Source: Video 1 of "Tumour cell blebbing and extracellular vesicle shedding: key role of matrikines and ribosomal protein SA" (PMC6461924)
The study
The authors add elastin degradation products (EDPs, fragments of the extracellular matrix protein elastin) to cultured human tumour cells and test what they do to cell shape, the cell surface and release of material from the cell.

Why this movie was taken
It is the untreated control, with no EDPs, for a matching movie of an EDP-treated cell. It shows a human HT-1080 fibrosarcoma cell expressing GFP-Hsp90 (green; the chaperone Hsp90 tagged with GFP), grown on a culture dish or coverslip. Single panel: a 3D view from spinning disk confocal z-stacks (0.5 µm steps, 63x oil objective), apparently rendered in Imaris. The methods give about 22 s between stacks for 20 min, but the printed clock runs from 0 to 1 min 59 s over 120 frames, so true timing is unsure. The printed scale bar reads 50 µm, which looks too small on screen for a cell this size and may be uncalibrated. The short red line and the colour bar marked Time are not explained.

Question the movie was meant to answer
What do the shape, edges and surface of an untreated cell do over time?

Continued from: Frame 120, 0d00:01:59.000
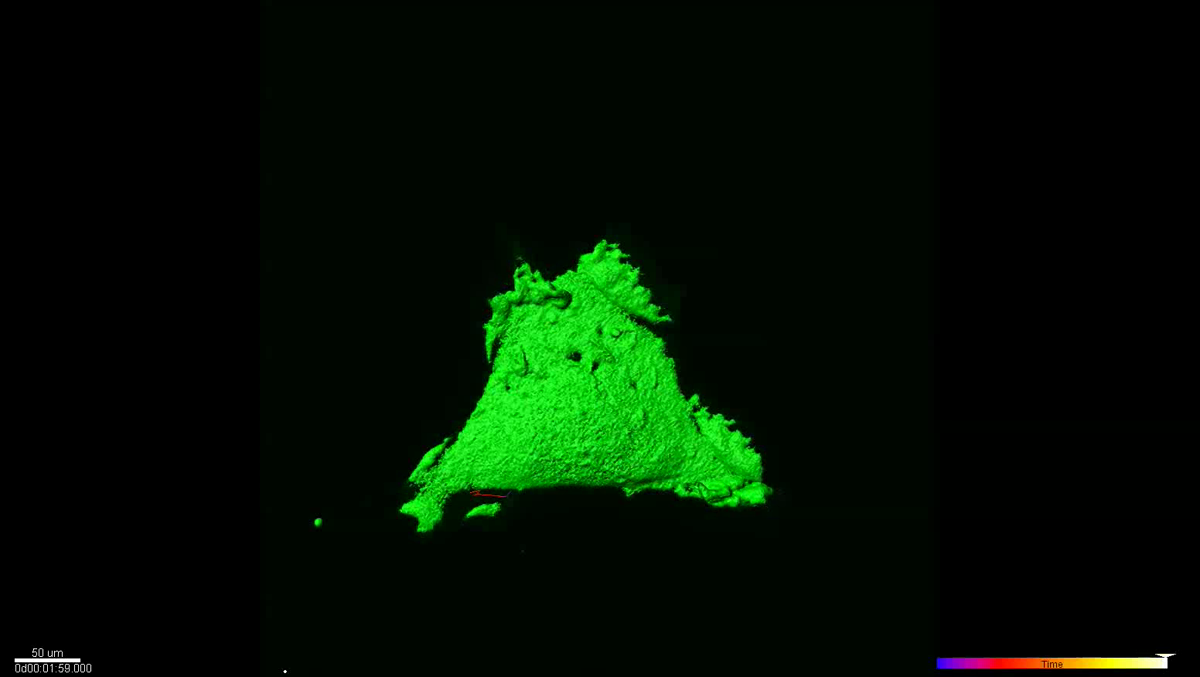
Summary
An untreated HT-1080 cell keeps remodelling its edges while anchored corners hold its overall shape. GFP-Hsp90 acts as a cytoplasmic fill, so the rendered surface reports cell shape rather than chaperone activity. By printed clock, both feet extend, widening the span between them by about 15%, and a sheet beside the stubby projection folds over by 0:27. The lacy foot then holds; its tip vanishes only in isolated frames, including 0:41, while haze remains, so it did not let go. The narrow protrusion shortens through about 0:52 and is replaced by a blunt front by 1:07. That front settles, ruffles again by 1:33, and ends at 1:59 as a spreading fan on one side and a backward-rolling fold on the other. The edge between the feet stays concave throughout.

In mesenchymal cells generally, branched actin drives sheets, bundled actin makes spikes, and myosin II pulls between integrin adhesions. That probably explains the cycling here, but none of these was labelled. Pits persist in the body for much of the movie.

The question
The movie answers this partly. Shape: the cell stays spread between two feet, with no rounding or net migration; its centre barely moves and its projected area changes by only about 2% between 0:00 and 1:59. Edges: they extend, fold and withdraw at several sites; the narrow protrusion at 0:27 is a blunt front at 1:07. Surface: the body stays continuous and finely pebbled, with pits and shifting clefts (1:07, 1:33) but no large blebs, whereas the companion EDP movie shows plain rounded blebs in a similar rendering. I saw no clear release; the nearest persistent particle was present at 0:00 and stays put. Thin sheets and small vesicles could fall below the rendering threshold. The uncertain timing and scale prevent rates, and one control cell cannot prove an EDP effect.

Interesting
1. Several body pits enlarge early and persist, and some narrow or fade by 1:59. They could be vacuoles or macropinosomes excluding GFP-Hsp90, or thinned surface. In macrophages, most macropinosomes form where neighbouring ruffles collide (PMC8355319), but the central pit opens in smooth body away from the ruffling edges. Persistence makes local structures fairly likely; their identity is uncertain. Test with fluorescent dextran, a membrane dye and raw z-sections.

2. Thin parts of the cell drop out of the rendering and return within a frame or two: a sliver below the concave edge before 0:10, the lacy foot's tip around 0:41, and the lobes beside that foot around 1:19. Haze remains each time, so apparent retraction or detachment can be false. The elongated fragment first resolved near 1:22 lies where the early sliver flickered, so it may belong to a thin attached sheet. I am confident for the foot and lobes, moderately so for the fragment. Test with a membrane marker and lower thresholds.

3. Neighbouring halves of the front behave oppositely at 1:59. The behaviour is clear, but its cause is a guess: local adhesion or Rac activity may decide whether actin assembly spreads or folds the edge. Image LifeAct with paxillin or a Rac sensor, then inhibit Arp2/3.

